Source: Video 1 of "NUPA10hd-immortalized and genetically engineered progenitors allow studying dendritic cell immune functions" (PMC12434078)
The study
The authors immortalize mouse bone marrow progenitors with either of two Hox-based constructs (constitutive NUPA10hd or 4-OHT-inducible Hoxb8), differentiate them into dendritic cells with GM-CSF, mature them with LPS, and test their functions alongside ordinary bone marrow-derived dendritic cells (mBMDCs).

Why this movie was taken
It belongs to a set of three (Videos 1-3) from the in vitro migration assay. Mature dendritic cells are embedded in a 3D collagen I gel in a chemotaxis chamber, with plain medium in one reservoir and 100 nM of the chemokine CCL19 in the other. The file has no caption; from the order in the text these are probably NUPA10hd cells, but Hoxb8 cells or mBMDCs are possible. Bright-field, no fluorescent marker, one view. The side of the CCL19 source is not marked, and the view may be rotated. The printed clock runs from 00:00 to 200:00, probably min:s, which makes about 4 min per frame (images were recorded every 2 min, at 37°C). Scale bar 100 µm.

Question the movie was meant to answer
How do the cells behave in the gel with a CCL19 gradient: do they change shape or position, and if so how fast and in which direction?

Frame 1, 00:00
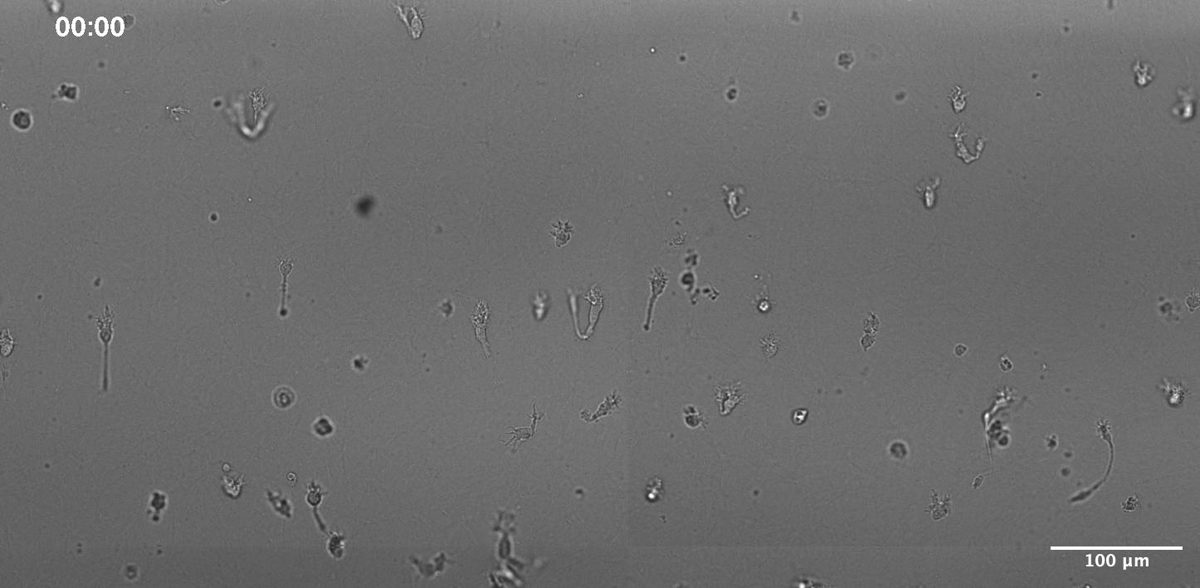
Mature dendritic cells sit in a collagen I mesh, seen by their own refractile contrast, and the experiment asks whether CCL19 steers them. From other work, LPS maturation raises CCR7, the CCL19 receptor that guides dendritic cells from tissue to lymph node. CCR7 signals through Gi to Rac, Cdc42 and Arp2/3, so actin-rich veils and dendrites grow where the receptor is most engaged, while RhoA-driven myosin II contraction squeezes the nucleus and pulls in the rear. In such gels, the cells need little integrin adhesion and thread through pores, using their protrusions to explore openings.

Many cells are already polarized at clock zero: they carry a ruffled, branched end and a narrow tail, some tails tens of micrometres long. Most ruffled ends face the same long edge of the field, an alignment that suggests the cells sensed a shared cue before recording began, probably CCL19 from that side. A few cells are bent into a U or V with both arms facing that way, perhaps two competing fronts caught around collagen fibres. Other cells point elsewhere, and compact round ones show no polarity; these may be unresponsive, dying or not yet spread. A single frame shows orientation, not movement, so direction and speed remain to be tested.

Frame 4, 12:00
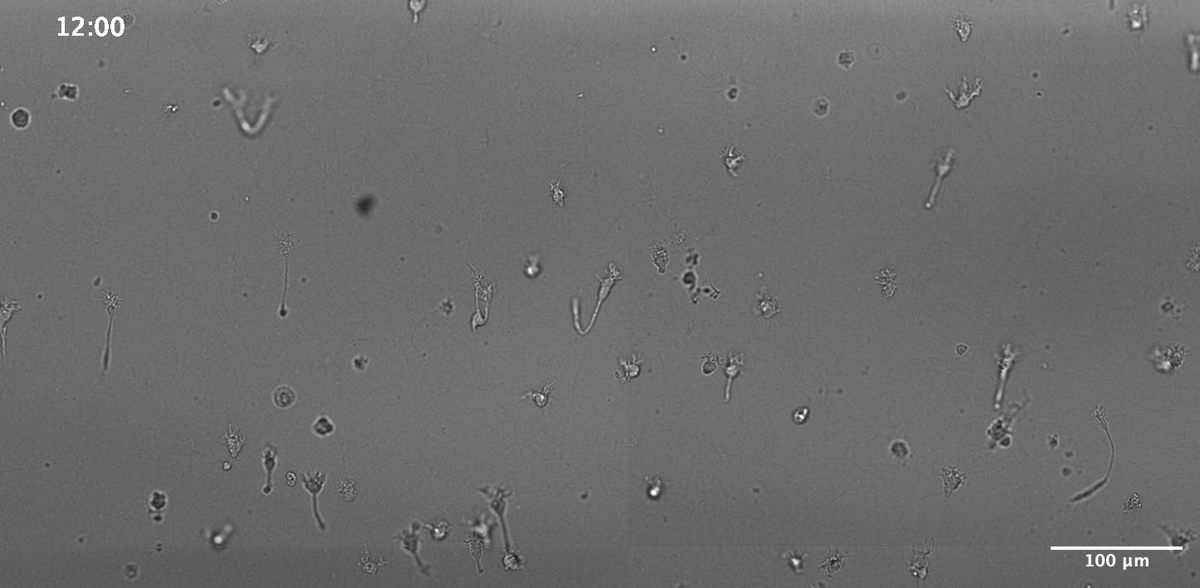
The dendritic cells are migrating, and most travel the way their ruffled ends already pointed. Two leading cells cover roughly 40-55 µm in 12 min, about 3.5-4.5 µm/min if the clock is min:s, and others enter from the opposite edge. Compact round cells stay put, so the gel is not drifting; they look unresponsive or dead. This shared direction fits CCR7 reading the gradient, although the source side is unmarked.

Front and rear move out of step. One cell holds its bulbous rear fixed while its front advances and its body thins; another pulls in its tail almost completely as its body moves forward. Probably actin growth drives the front and myosin II contraction frees a rear snagged on collagen.

The two-front idea gains support: one arm of a U-shaped cell lengthens while the other slowly shortens around a fixed bend, and a nearby two-ended cell rounds up, then sends a new protrusion forward. The blurred V instead keeps its shape, while a separate cell between its arms moves away.

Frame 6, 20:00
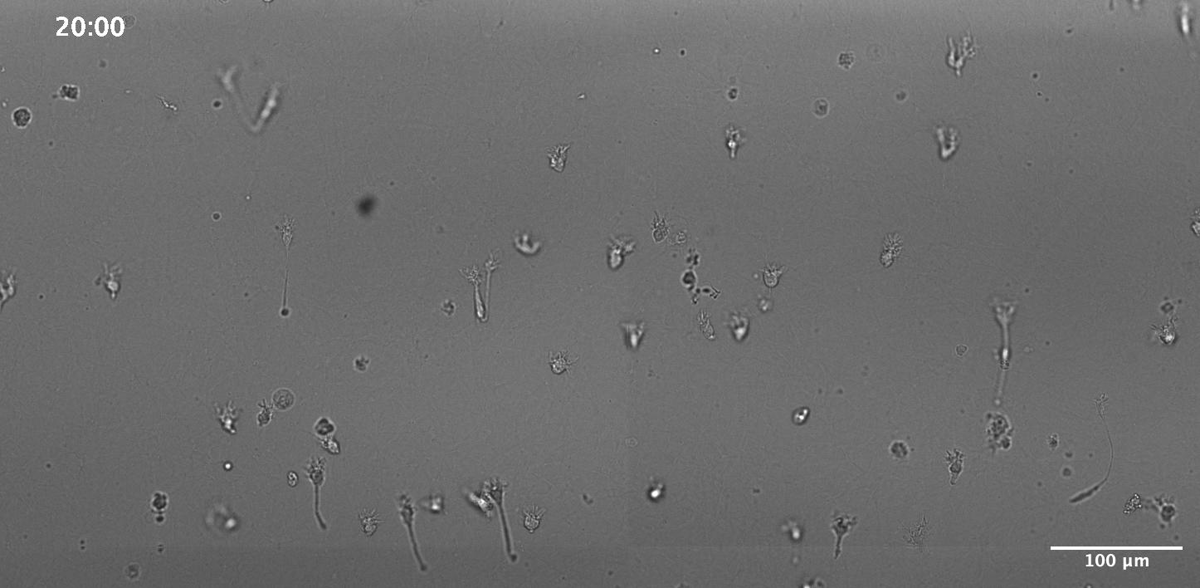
The dendritic cells keep migrating the same way, and several now resolve the lag between front and rear. Three stretched cells pull in tails that had trailed tens of micrometres, mostly within 4 min, and become compact while their ruffled fronts keep advancing. That abrupt collapse suits a rear snagged on collagen and then freed, probably by RhoA-driven myosin II contraction. Others remain held: one front gains about 35 µm in 8 min over an almost fixed tail tip, leaving a swelling midway that may be the nucleus in a tight pore.

Competing fronts have different outcomes. The U-shaped cell absorbs its shorter arm, straightens and then retracts its tail, so one front wins. Its neighbour instead shows two ruffled arms on a shared base, unless these are two overlapping cells. The blurred V did change after all: one arm thins as the other thickens, as if cell contents are shifting across.

Compact migrating cells cover 25-40 µm, about 3-5 µm/min, matching the earlier speed.

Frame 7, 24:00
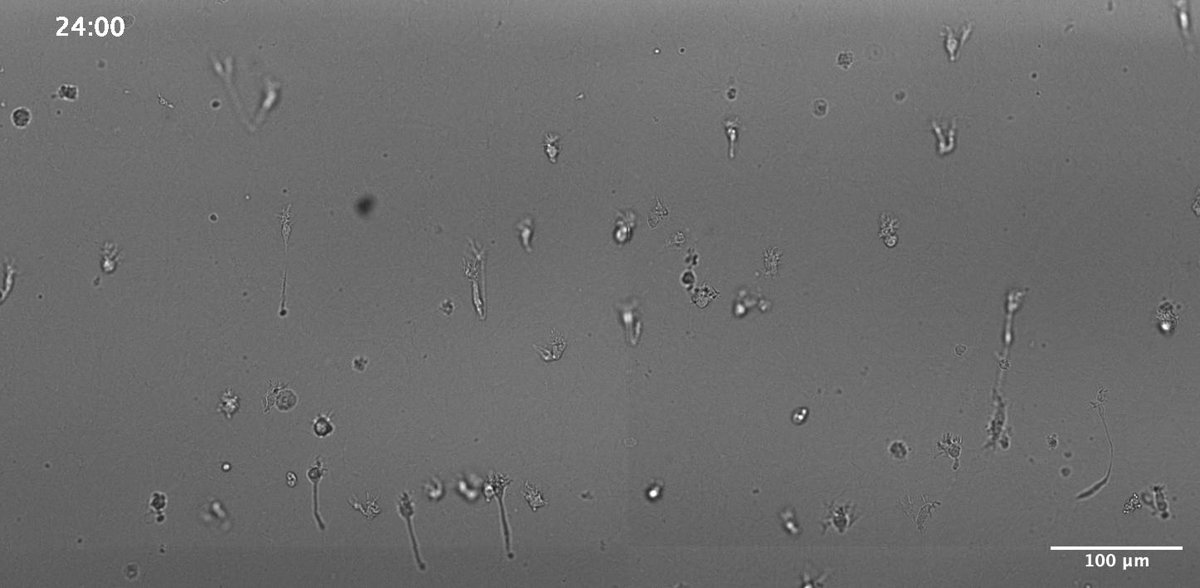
The dendritic cells keep moving in the same direction, and forking now looks like a routine part of it. A compact cell splits its broad fan into two unequal arms, two cells nearer the leading edge hold U or V shapes, and another leaves a short arm around a bend as its longer arm advances. Elsewhere, a U-shaped cell becomes a single front with a short tail. This probably reflects actin fronts testing pores on both sides of a collagen obstacle until one wins.

The neighbour with two ruffled arms extends its thin arm by about 10 µm, while the thicker arm gains only about 4 µm. Both arms still run into one rounded, fixed base, which favours a single cell with an open contest.

Compact cells cover about 10-22 µm (2.5-5.5 µm/min), whereas several long-tailed cells gain little, consistent with anchored rears slowing them. Behind one stretched cell, a cell in a cluster extends along nearly the same path, perhaps using the same channel, although overlap makes their boundary uncertain.

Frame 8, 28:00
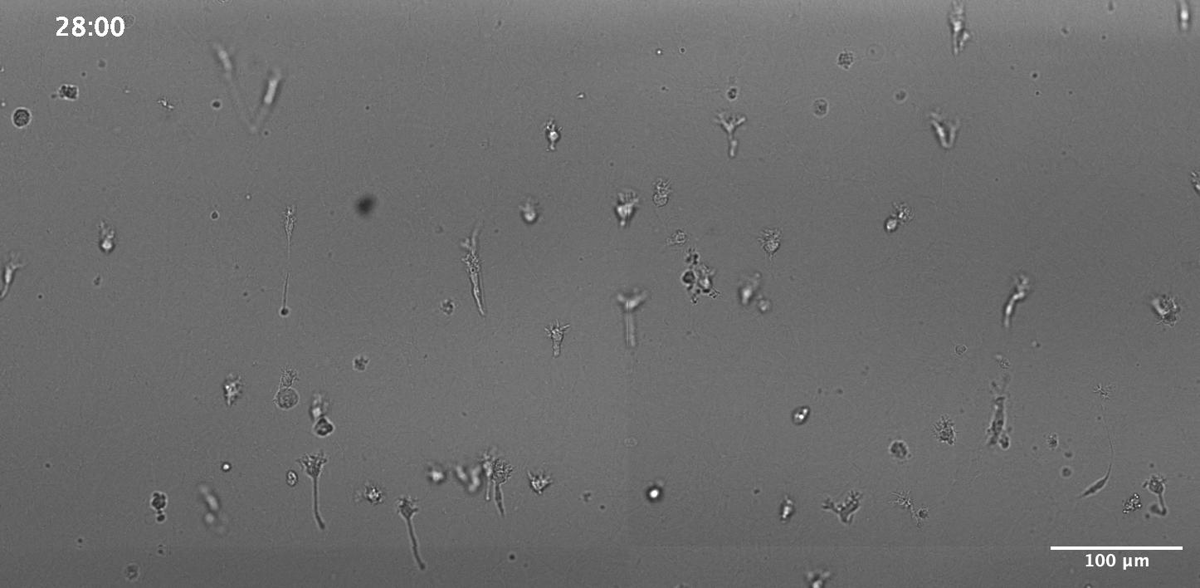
The dendritic cells keep heading the same way, and this interval shows forks being resolved. Two U-shaped cells, one mid-field and one near the leading edge, each shift to one dominant front as the shorter arm is absorbed or shrinks. A third V gathers into a single stalk with short fingers. Losing arms seem to be withdrawn rather than torn off, probably because contraction empties them into the better-placed front. The contest then restarts: the mid-field cell broadens into a T-shaped front, and a tailed cell splits into a Y over a fixed base.

The stretched cell frees its rear and pulls clear of the cell behind it, settling that they are separate; the follower still points along the same path. Another cell withdraws about 30 µm of tail while its front barely moves, so rear release need not bring immediate advance.

Compact cells cover about 10-16 µm (2.5-4 µm/min), and one passes a stationary round cell. Several long-tailed cells remain stalled.

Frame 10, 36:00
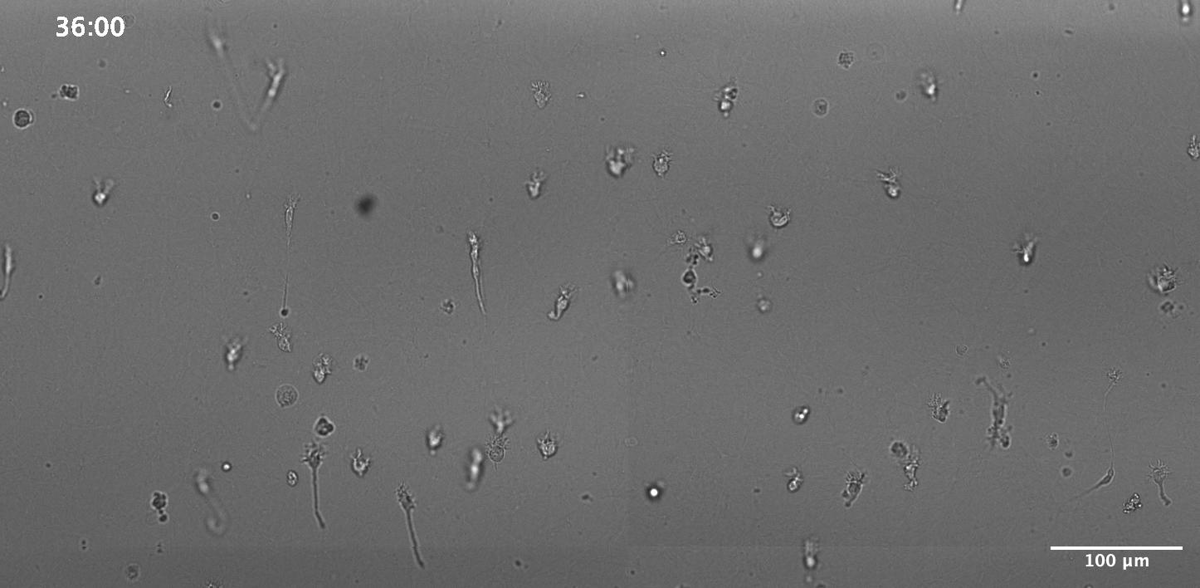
The dendritic cells keep advancing in the same direction, and several forked cells become compact single-front cells. The mid-field T-shaped cell withdraws a roughly 33 µm stalk within 4 min while its front gains only about 10 µm, and a Y-shaped and a V-shaped cell near the leading edge also lose their extra arm or stalk. A cell crossing that edge holds its tail for 4 min, then pulls it out of view. This favours rear retraction as an abrupt step, probably myosin-driven release from collagen.

Compact cells cover about 20-35 µm in 8 min (2.5-4.5 µm/min). Three pull away from stationary round cells or a debris-like cluster, so contact with them does not trap a motile cell. Several long-tailed cells stay anchored; one withdraws its side branches without advancing. The blurred V also persists, both arms extending slightly around a fixed bend.

The two-armed neighbour now lies in one line, with one front ahead of the other over a single visible tail. Its arms had shared a rounded base, so they probably belong to one cell and lie over each other at different depths, though two overlapping cells remain possible.

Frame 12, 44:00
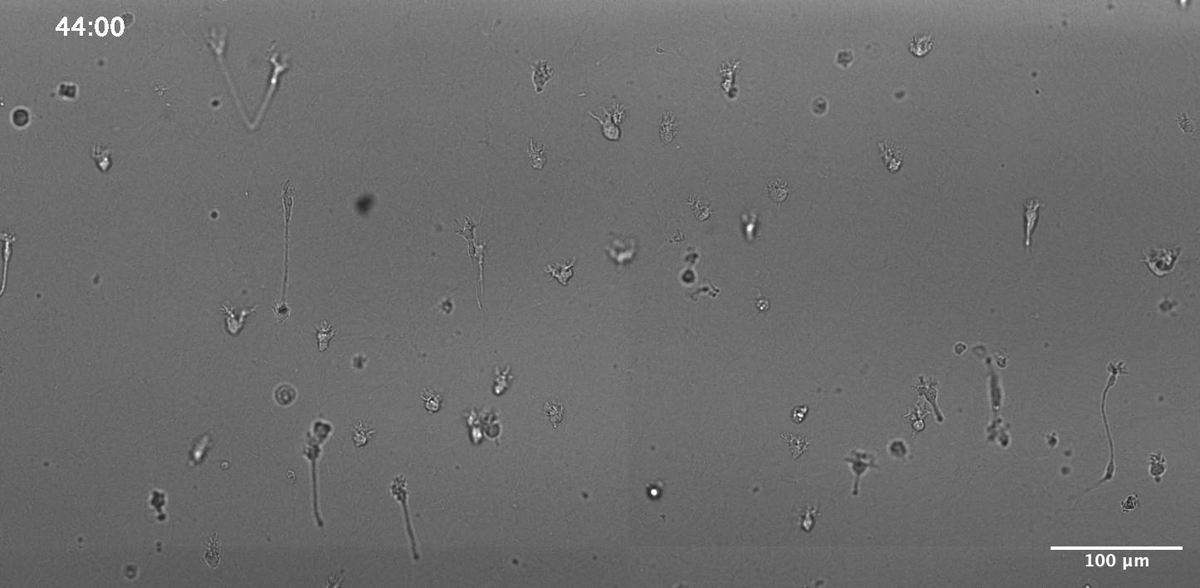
The dendritic cells keep advancing the same way, with compact cells covering about 20-39 µm (2.5-5 µm/min), so their pace has not faded. A hook-tailed cell pulls in roughly 40 µm of tail within 4 min, and a shorter-tailed neighbour broadens into a fan: rear release again, probably by myosin II.

The two-armed mid-field cell shows two parallel tails ending close together, then two ruffled fronts, one ahead of the other. One cell forked around a collagen fibre fits its earlier shared base best, though two cells in one channel remain possible. Behind a long-tailed cell, a ruffled follower reaches the bead at its tail and overlaps it. The strand looks thicker, but a distant strand sharpens at the same time, so this is probably focus.

Anchored cells lag. One cell that has been stretched since the start now spans roughly 105 µm, and its front gains only about 5 µm over a fixed tail tip; its rear swelling may hold the nucleus. The V extends both arms about 8-10 µm around its fixed bend, so neither front has won.

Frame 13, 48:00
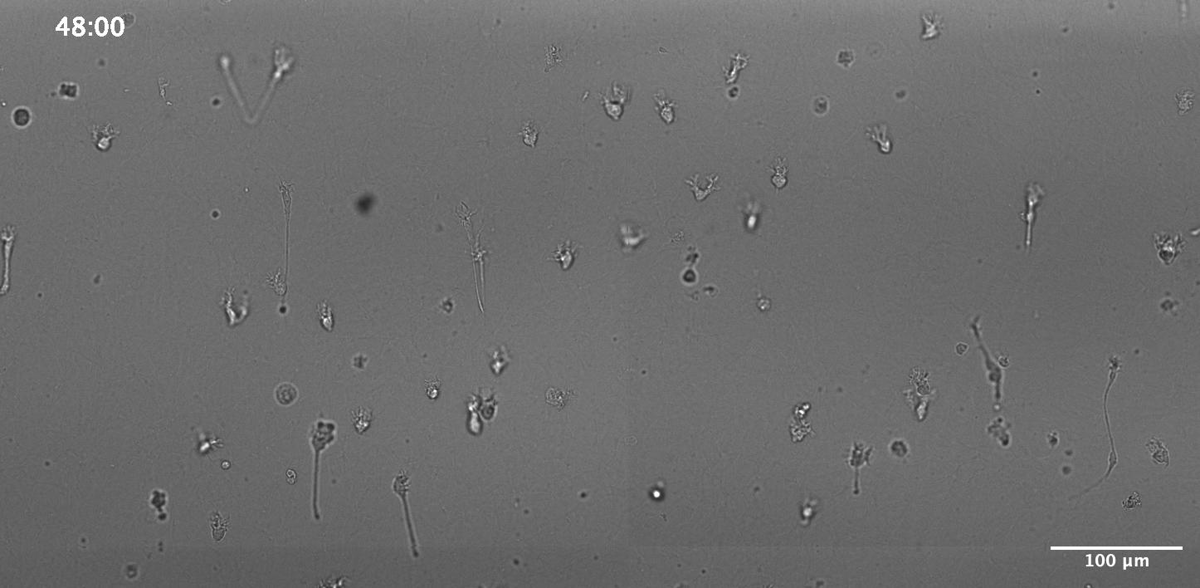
The V-shaped dendritic cell is finally losing one of its competing fronts: one arm draws back about 20 µm while the other swells at its tip, the bend staying nearly fixed. Contraction is probably moving cell contents into the favoured arm. A three-pronged mid-field cell likewise gathers into one front, while another opens into two arms, so forking continues.

At the bead-tailed strand, the follower has moved off the bead and now climbs beside the strand, so the two cells are separate. The bead stays at the tail's end and probably marks where that tail is anchored. In the roughly 105 µm stretched cell, the rear swelling advances about 10 µm while the front stalls, as expected if a nucleus is being drawn through the gel. The mid-field fork remains unresolved: its leading front gains about 9 µm over nearly fixed tails.

Another cell elongates between two stationary round cells, and compact cells keep the same heading at roughly 2.5-4.5 µm/min.

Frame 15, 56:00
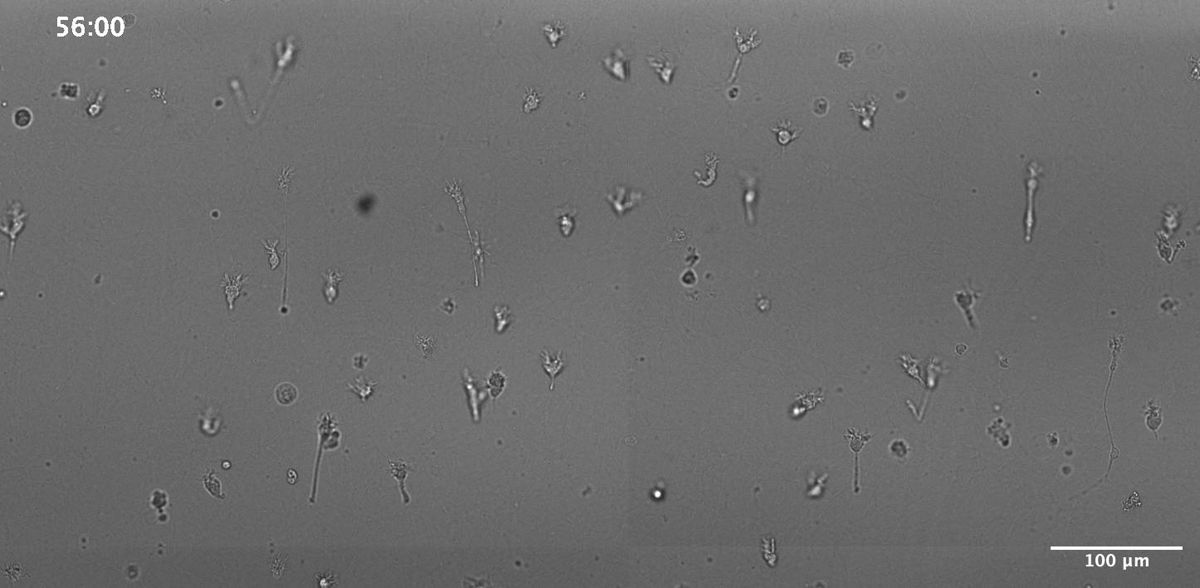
The dendritic cells keep heading the same way, and this interval shows that rear release can be gradual. A dark, stretched cell shortens its rear by roughly 55 µm in two similar steps, and another cell withdraws about 40 µm of tail over the full 8 min while its front gains only about 10 µm. Myosin II contraction probably draws such tails in against lingering collagen drag.

The V continues resolving: its losing arm shrinks by about another 20 µm and its winning front edges forward. In the mid-field fork, the leading part draws in about 20 µm of tail alongside the smaller front, which puts out fine filaments but does not advance. These parts are coming apart, whether as two cells or as two arms of one. Along the bead-tailed strand, the follower climbs beside it and is clearly separate, while the strand still ends at the fixed bead.

One cell stretches away from a stationary round cell with its tail tip still beside it, suggesting a local snag. Compact cells cover about 20-34 µm (2.5-4.2 µm/min), so chemotaxis-like movement persists.

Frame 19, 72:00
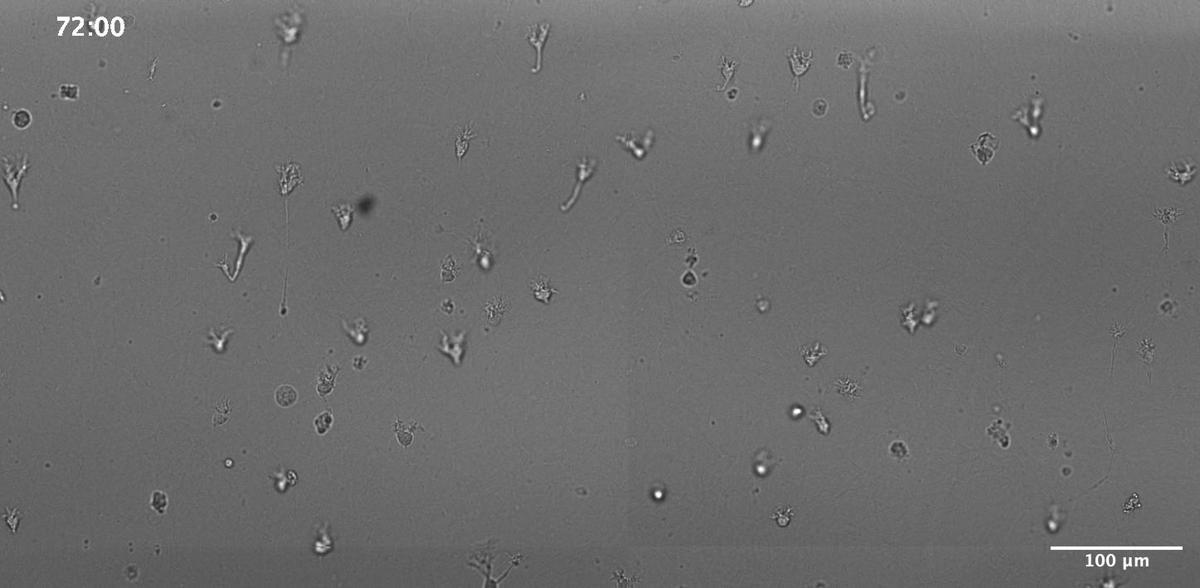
The dendritic cells keep heading the same way, and tail release settles several open cases. The blurred V empties its losing arm, then lets go of its bend within about 4 min, becoming one cell with one front, probably as myosin II contraction overcomes the snag. The mid-field fork separates: its leading part draws about 40 µm further ahead, while a star-shaped part with fine filaments stays where it was. Because the two arms had shared one base, the star may be a losing arm torn off without a nucleus, though a second cell is not excluded. Beside a stationary cluster, another cell pulls in about 50 µm of tail over 8 min and then moves off.

Forking persists too: one compact cell opens into a V, whose longer arm then extends over a fixed bend.

Most compact cells cover 43-57 µm (2.7-3.6 µm/min), but one formerly tailed cell travels roughly 110 µm (7 µm/min), perhaps through more open gel. The bead-tailed front stays about 100 µm from its bead while the follower approaches beside the strand, then overlaps the front; this favours an anchored tail end.

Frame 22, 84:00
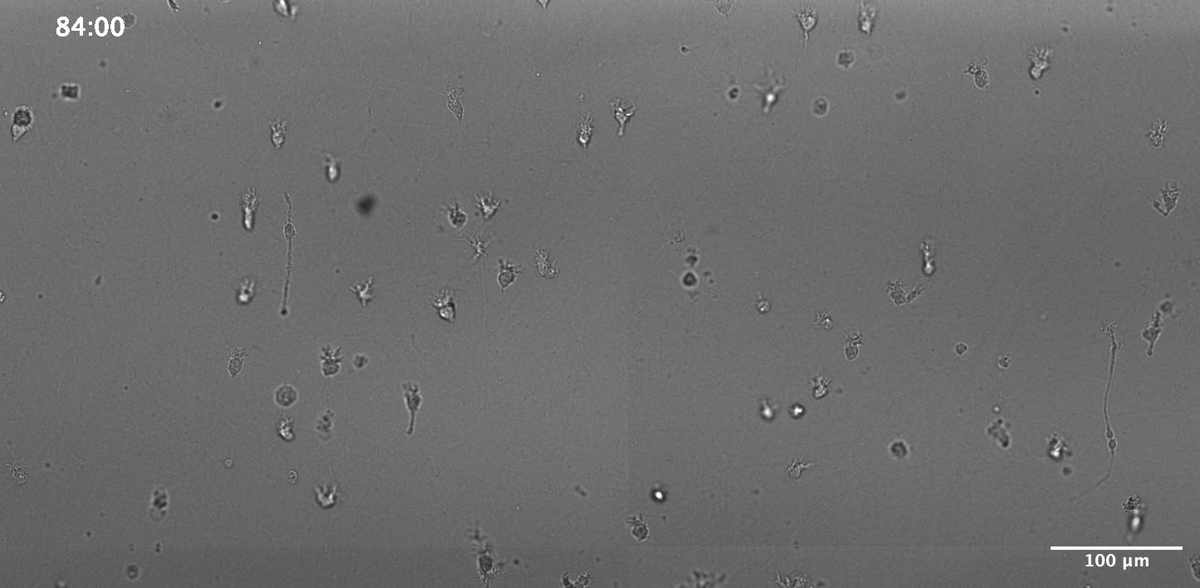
The dendritic cells keep their shared heading, and the bead-tailed cell begins to slip backward after a follower passes its front. The follower, climbing at a steady 3-3.5 µm/min, reaches the ruffled front, crosses it and leaves as a compact cell. The anchored cell's swollen body then slides about 23 µm toward the fixed bead between 76 and 84 min, and its front draws back about 15 µm in the last 4 min. Passing contact may have loosened the front, though this could be coincidence. On the far strand, roughly 135 µm long, the rear swelling has barely moved; it only looks clearer because that strand has come into focus.

The star-shaped body barely moves, fine trailing strands behind it, while another cell passes it, so an obstructed or weakly motile neighbour need not block the route.

Two cells withdraw tails of about 30-45 µm within about 4 min, probably by myosin II contraction. Another does the reverse: its front gains about 25 µm over a nearly fixed rear, drawing out a new tail. One forked cell curls into a hook before settling on one front. Compact cells cover about 20-43 µm (1.8-3.6 µm/min).

